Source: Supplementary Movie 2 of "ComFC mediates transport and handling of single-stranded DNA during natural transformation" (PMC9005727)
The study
The authors ask what ComFC does in natural transformation, the process by which bacteria take up DNA from their surroundings and build it into their chromosome. They compare wild-type bacteria with mutants lacking single transformation genes.

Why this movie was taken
It shows the ΔcomEC mutant, which lacks another gene needed for transformation; companion movies show wild type and ΔcomFC. The bacteria express GFP (green, marks the cell interior). They were incubated for 7 min with a 408 bp double-stranded DNA labelled with ATTO-550 (red), washed, covered with low-melting agarose containing serum, and imaged live at 37 °C on a confocal microscope with a 60x objective. Single panel, merged colours. The paper says cells were followed for 3 h; the file has 13 frames, with no clock or scale bar visible in the frames supplied, and the frame interval is not stated.

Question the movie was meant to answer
Where is the labelled DNA relative to the GFP-filled cells, and does its position or signal change over time?

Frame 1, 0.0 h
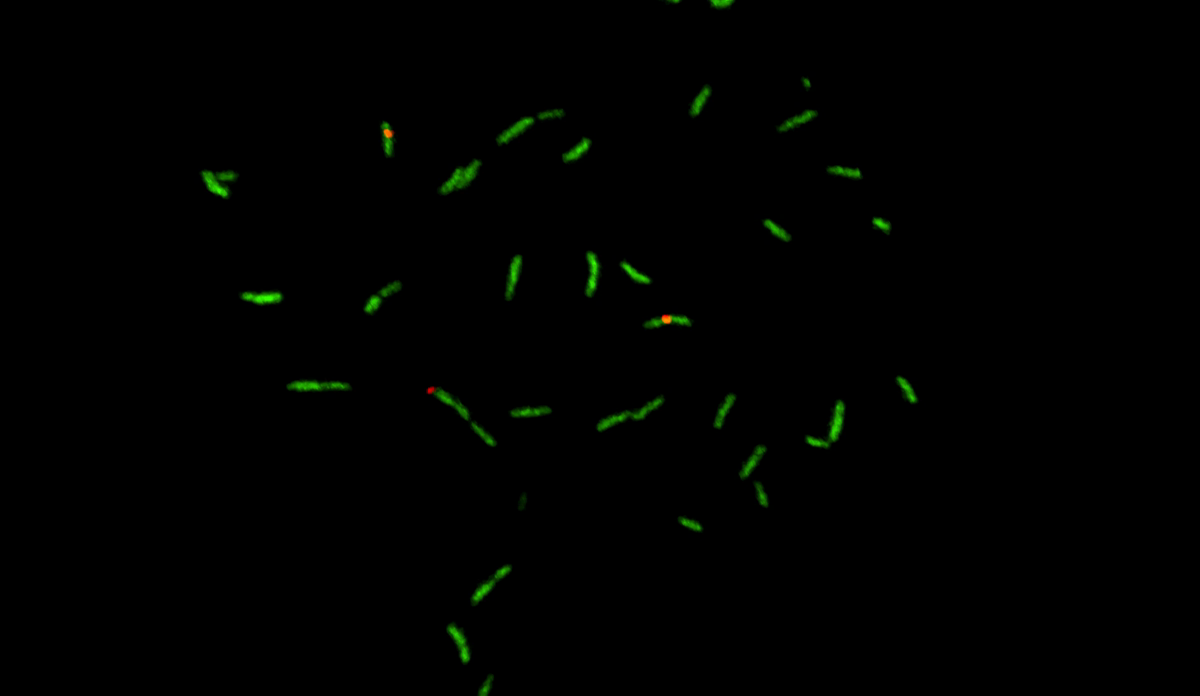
These *Helicobacter pylori* cells are naturally competent. In work on this species, the ComB machinery, related to type IV secretion systems, pulls double-stranded DNA across the outer membrane into the periplasm, where ComH binds it. The inner-membrane channel ComEC then passes a single strand into the cytoplasm, where DprA and RecA help recombine it into the chromosome. These mutants lack ComEC, so the ComB step should still work while entry into the cytoplasm should not. The movie tests whether DNA taken up in this state stays put, moves or fades.

After the 7 min pulse, only three of a little over thirty cells or cell pairs hold obvious ATTO-550 DNA, each in one compact focus, which probably contains many 408 bp fragments. One focus lies off-centre on a short rod, one near the middle of a longer, possibly dividing cell, and one just beyond the GFP-filled cytoplasm at a cell tip. That last position fits DNA in the periplasm or bound to the surface. Earlier work favours the periplasm, because such foci nearly vanish without ComB or ComH yet form at normal frequency without ComEC (PMC6877725). The other two overlap GFP, but at this resolution DNA in the envelope above or below the cytoplasm would look the same. The GFP-filled rods look intact, and several are paired end to end or narrowed in the middle, suggesting the population was growing and dividing when mounted.

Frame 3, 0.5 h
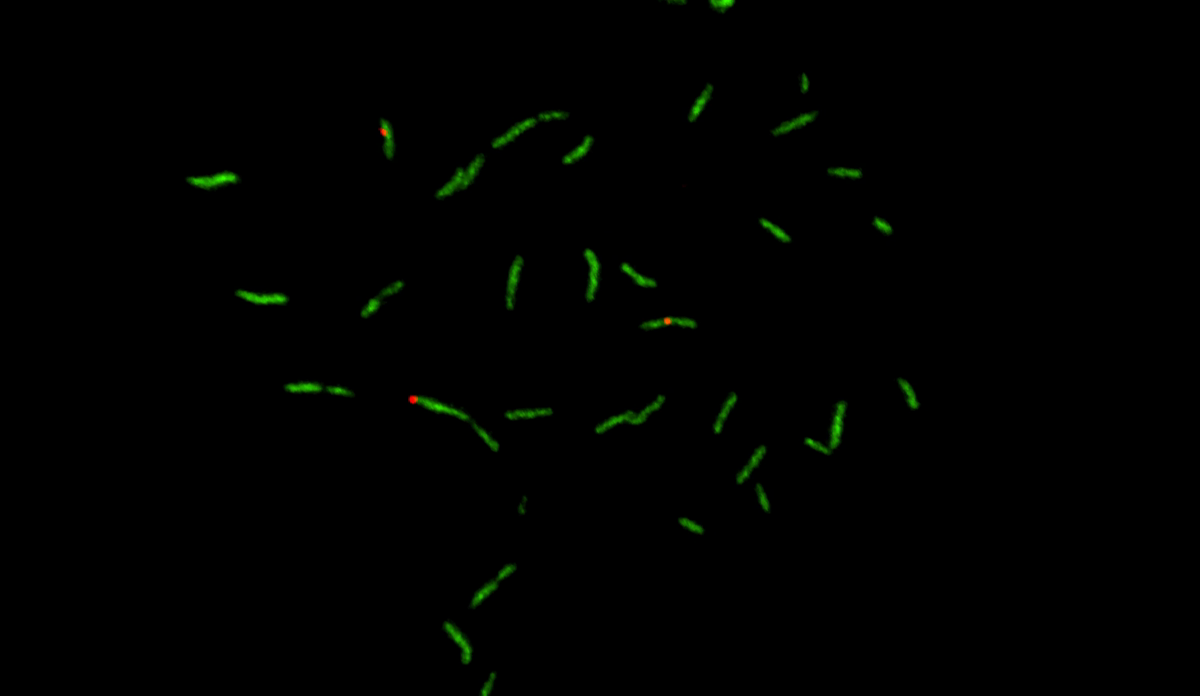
The ΔcomEC cells keep growing while their imported DNA stays as the same three compact foci, with no obvious spread through the GFP-filled cytoplasm. That is what a block at the inner membrane predicts, though it does not prove it. The tip focus is the most informative: its cell lengthens and swings, and the DNA travels with the pole, still just beyond the GFP. It is therefore attached to the cell, in the periplasm or on its surface, rather than stuck to the glass or agarose. Its signal more than doubles by 0.2 h, probably because the pole moves into focus, since free DNA was washed away.

On the short rod, the focus has shifted from one side of the cell to the opposite flank, which favours DNA on the envelope of a rod that is rolling about its long axis. The other two foci are already dimming: the mid-cell one keeps its place but has lost about half its signal, and the short rod's about a third. Bleaching, defocus or DNA loss could explain this.

Several unlabelled rods are visibly longer, and one end-to-end pair now shows a clear gap in GFP, consistent with its daughters' cytoplasms separating. The DNA thus persists in live, growing cells.

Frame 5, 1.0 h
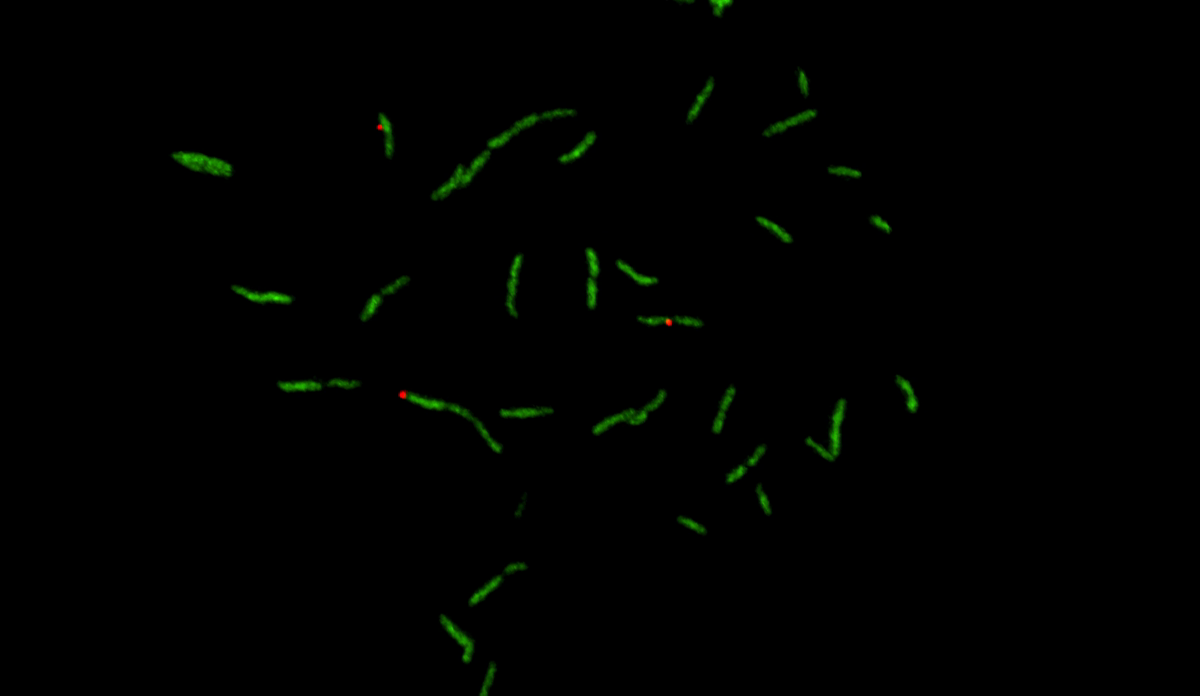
The ΔcomEC cells keep growing and dividing, and all three DNA foci now look more clearly tied to the cell envelope. On the short rod, the focus has moved steadily outward until it protrudes beyond the flank, completing a sweep across the cell's width since the start. A rod rolling about its long axis with DNA fixed to its envelope would do this. The mid-cell focus now lies beside a new GFP gap, where the daughters' cytoplasms are separating, and has shifted to the opposite flank, so its DNA may be in periplasm at the division site. The tip focus is carried outward as its cell lengthens, still just outside the cytoplasm. Together these positions support DNA held outside the inner membrane, as expected without ComEC, although surface binding remains possible. Signal is less stable than position: the short-rod and mid-cell foci each hold roughly half or less of their first signal, while the pole focus has come down only from its 0.2 h peak. Bleaching, changes in focus as cells roll, and DNA loss could all contribute.

Two unlabelled rods also develop GFP gaps near their middles. One bright body broadens into a striated spindle, probably daughters lying side by side, though swelling or rotation could look similar.

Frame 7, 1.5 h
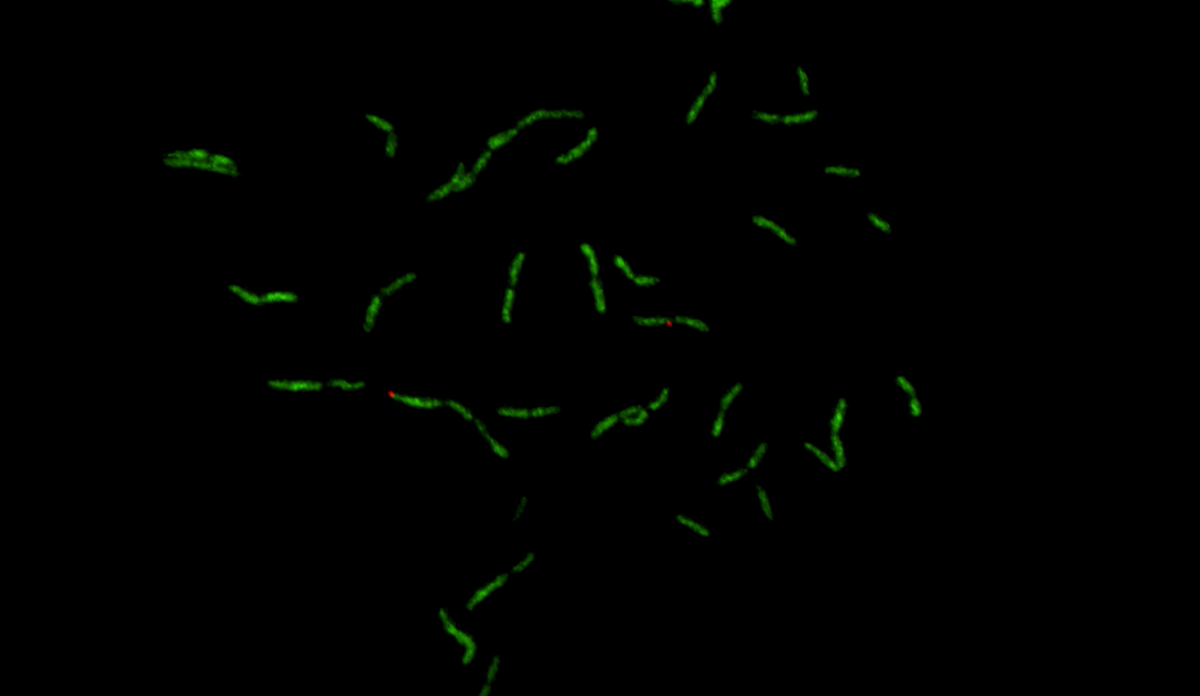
The ΔcomEC cells keep dividing, but their DNA signal is now weaker: the focus on the short rod is lost and the other two hold less than half their 1.0 h signal. The short rod's focus overlaps the GFP again at 1.2 h, still a strong compact spot, and is gone one frame later as its cell bends sharply into two arms. So abrupt a loss is hard to explain by gradual bleaching; the DNA more likely rolled out of the confocal section or detached, though rapid degradation is possible. The cytoplasm of that rod shows no rise in ATTO-550 as the focus goes, so nothing suggests release inward. The division-site focus drops to a fifth of its 1.0 h signal at 1.2 h and then doubles by 1.5 h; bleached dye would not recover, so movement in and out of focus must cause part of its change. The two remaining foci keep their places at the pole and division site, as expected for DNA held in the envelope.

Growth continues regardless. The tip-labelled cell is now a chain of about three segments, and several rods gain GFP gaps or kink at mid-length, probably at division sites. The broad spindle resolves into parallel strands, supporting side-by-side cells over swelling.

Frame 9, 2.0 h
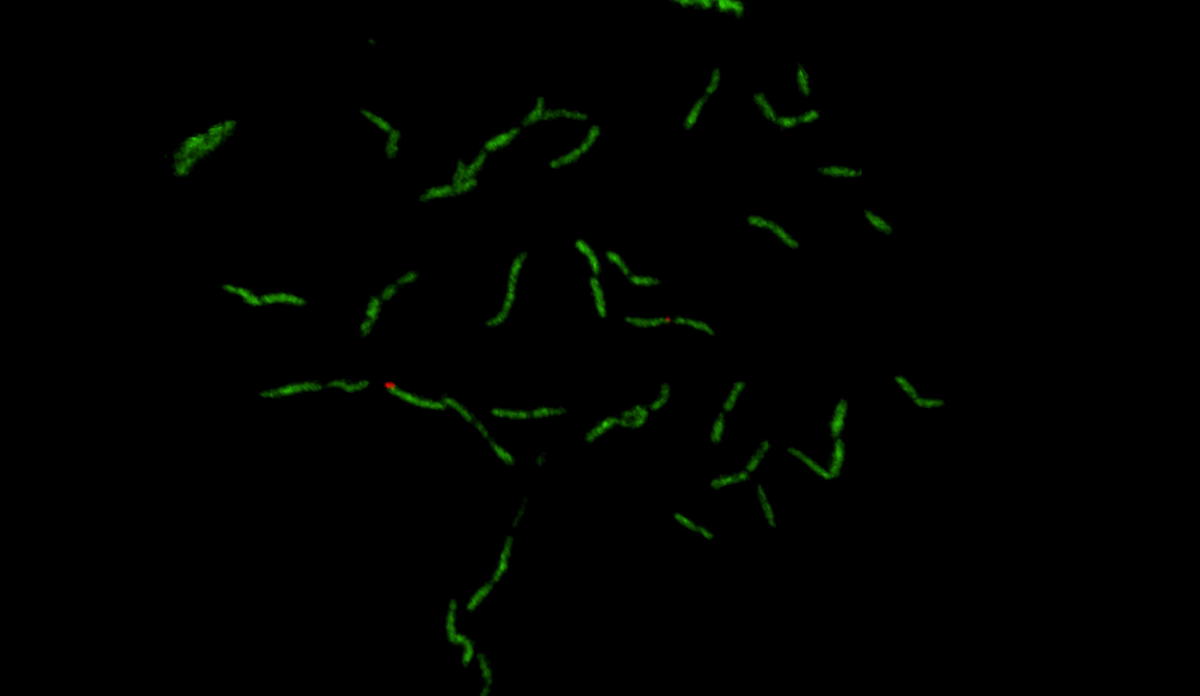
The ΔcomEC cells keep their two remaining DNA foci at the same pole and division site, and the pole focus is larger and brighter again, at nearly twice its 1.5 h signal. With free DNA washed away, renewed uptake is unlikely, so the pole probably shifted within the confocal section. The division-site focus is clear in the GFP gap at 1.8 h, back on its original flank, which again suggests rolling, then falls to about a third of that signal by 2.0 h. Part of its dimming is therefore focus change, not DNA loss alone. The short rod's focus does not return, and no cytoplasmic ATTO-550 haze appears, consistent with DNA still held in the envelope.

Most cells lengthen, and several hinge at mid-length into V or U shapes, probably because joined daughters push against the agarose. One pair gains a third GFP segment, but another rod's earlier gap closes, so gaps alone do not prove division. The side-by-side bundle abruptly turns together, suggesting its cells adhere.

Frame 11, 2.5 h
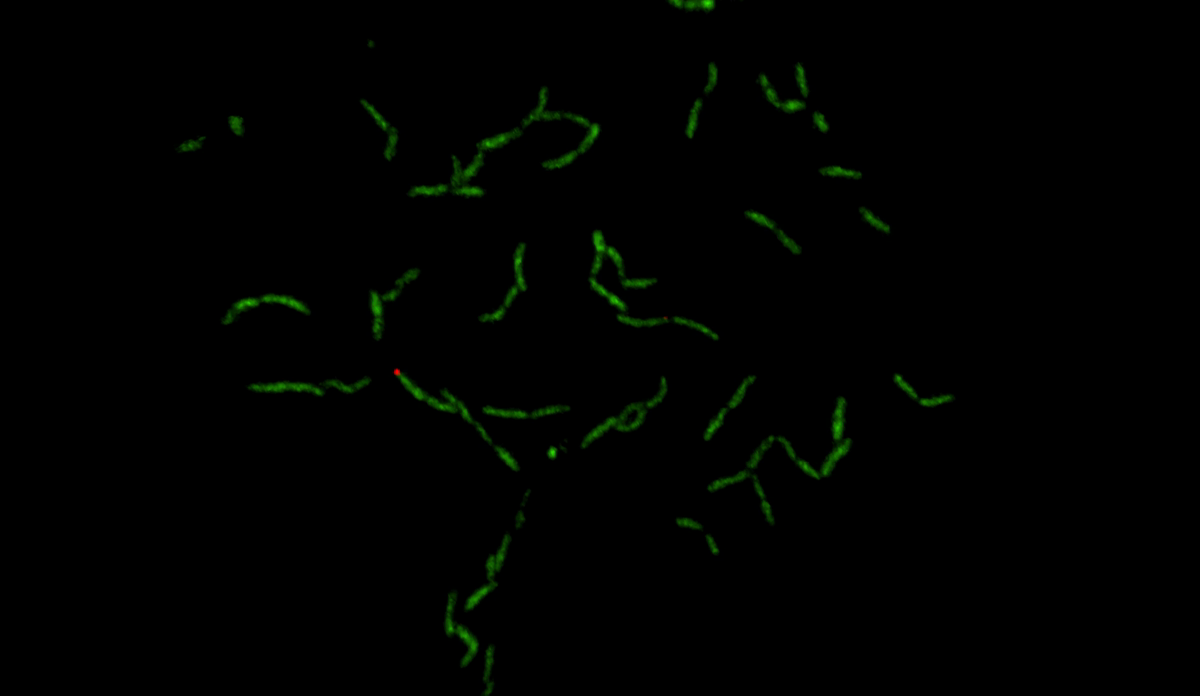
The ΔcomEC cells keep lengthening and separating, and the imported DNA stays at the cell edge. The pole focus is now more compact but still bright and just beyond the GFP, even as its cell swings, narrows at mid-length and slides its inner end alongside the next segment. So the DNA follows the pole through growth and rearrangement, as expected if it is held in the periplasm or tightly bound to the surface. The division-site focus recovers at 2.2 h and is barely visible at 2.5 h. It still flickers, but each recovery is weaker than the last, so a real decline from bleaching, degradation or DNA loss probably underlies the focus changes. No ATTO-550 haze appears in the cytoplasm.

Joined daughters pivot as they grow: one kinked pair becomes an arch, and another bends with a wider GFP gap. The side-by-side bundle shrinks abruptly, then appears as two separate pieces, so any adhesion I suggested was not lasting; its other cells probably left the confocal section. A compact GFP spot brightens near the tip-labelled chain, perhaps a rod seen end-on, though a rounded cell is possible.

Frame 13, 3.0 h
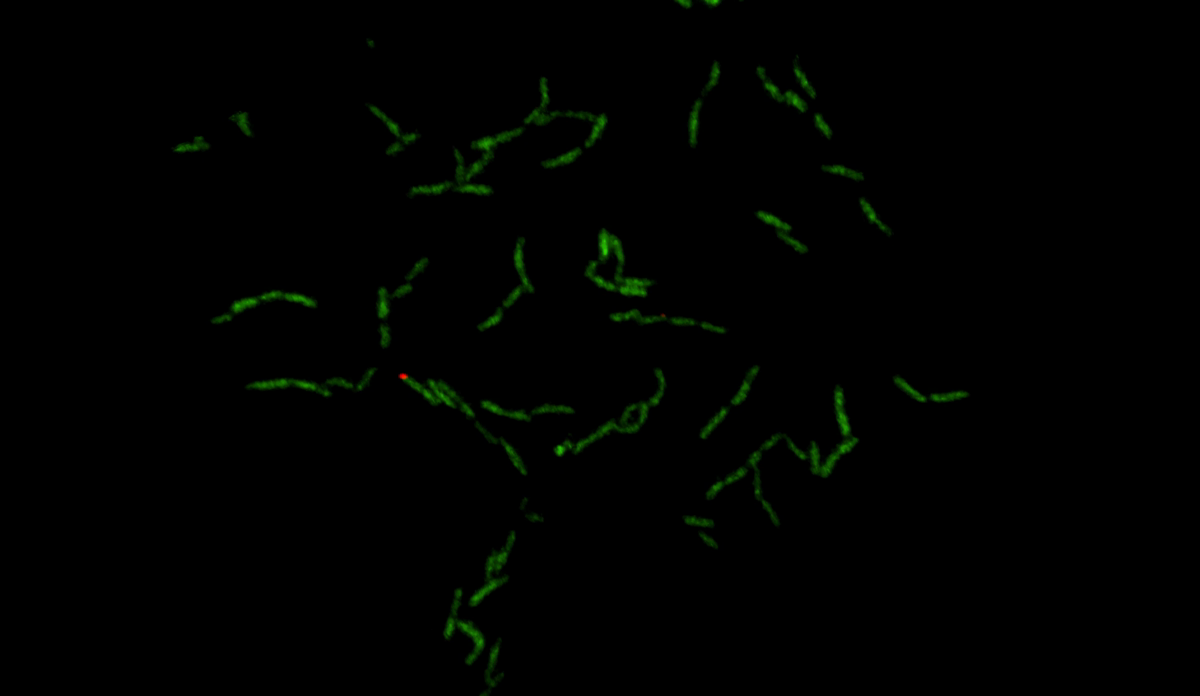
After 3 h, the ΔcomEC cells have grown and divided, yet their DNA remains in compact foci at the envelope with no visible spread into the GFP-filled cytoplasm. The tip-labelled cell itself separates at its narrowed middle, its inner half coming to lie beside the next segment, and only the outer daughter carries DNA. Its pole focus flattens and dims at 2.8 h, then brightens again on the same tip. The DNA has thus stayed with one pole rather than being shared among descendants, probably because it is held in the periplasm, although tight surface binding would look similar. The division-site focus stays visible at the cell edge but no longer recovers, at about a twentieth of its first signal. The pole focus ends near its first signal, about half its early peak, so dye bleaching at one rate everywhere cannot explain both; local loss, degradation or lasting defocus probably adds to it.

Growth still drives folding and separation: one bent pair now shows three GFP segments, one arm of the short rod that lost its DNA focus splits into two, and several joined cells slide side by side. The compact GFP spot now has a short rod-like extension, making a rod seen end-on more likely than a rounded cell.

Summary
In *H. pylori*, other work shows that ComB draws double-stranded DNA into the periplasm and ComEC passes a single strand into the cytoplasm. These cells lack ComEC, so imported DNA should stop outside the inner membrane. At 0 h, three of a little over thirty cells or pairs carry one compact ATTO-550 focus: on a short rod, near a cell's middle, and just beyond a pole. By 1.0 h, the short-rod focus has swept across the cell to protrude from the flank, as if the rod rolled, and the mid-cell focus lies at a GFP gap, probably a division site. The short-rod focus is strong at 1.2 h and gone by 1.5 h. The division-site focus flickers with ever weaker recoveries and holds about a twentieth of its first signal at 2.5 to 3.0 h. The pole focus travels with its tip, stays with the outer daughter when that cell separates, and is still bright at 3.0 h. Throughout, most cells lengthen, and many divide or fold at mid-length as joined daughters push against each other and the agarose; one rod doubles its length in 2 h and then separates. The block in DNA entry therefore coexists with growth.

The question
The movie answers this partly. The labelled DNA stays in compact foci at the cell edge, with no visible spread into the GFP-filled cytoplasm. The pole focus shows this best, lying just outside the GFP at 0, 1.0, 2.5 and 3.0 h; the flank focus at 1.0 h agrees. Position along the cell is stable, with shifts across its width that fit rolling, but signal is not: one focus is lost within one frame interval and another almost fades, and focus drift, bleaching, detachment and degradation cannot be fully separated. Cell-free DNA spots in the companion movies also fade, so some bleaching or dye loss is likely. Three foci are few, this movie cannot tell periplasm from surface, and dim cytoplasmic DNA could be missed. Earlier work helps: foci need ComB and ComH, and form at normal frequency without ComEC (PMC6877725), which favours the periplasm. In the wild-type movie, label overlaps GFP over longer stretches of several cells, unlike here, but some compact pole foci last 3 h there too. A lasting pole focus is therefore not by itself a sign of lost ComEC; the absence of spread is the more useful contrast, and three foci make it suggestive only.

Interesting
First, few cells carry visible DNA, about one in ten. Earlier work counted about 20% of wild-type cells with foci, and a similar share without ComEC, using projections through the cell depth (PMC6877725). Foci outside this section, faint foci or variable competence could explain the lower share, as could chance with three foci. Full z-stacks with a ComB reporter and DNase treatment, which removes exposed DNA, would test this.

Second, one focus sits near mid-cell at 0 h, before the GFP gap at 1.0 h, and another keeps to one pole for 3 h. Uptake sites or periplasmic DNA may favour poles and division sites, but two foci make this a weak guess. Mapping many foci against a membrane dye and fluorescent ComH or ComB would test it.

Third, growth is uneven: most rods lengthen, divide or fold by 3.0 h, while one isolated rod stays the same length until 1.5 h and gains only about a fifth by 3.0 h. It could be lagging, damaged or tilted out of the section. I am fairly sure of the difference in visible length, unsure of its cause. Tracking lengths in three dimensions with a viability dye, and comparing wild type, would show whether it is physiological and linked to ComEC loss.

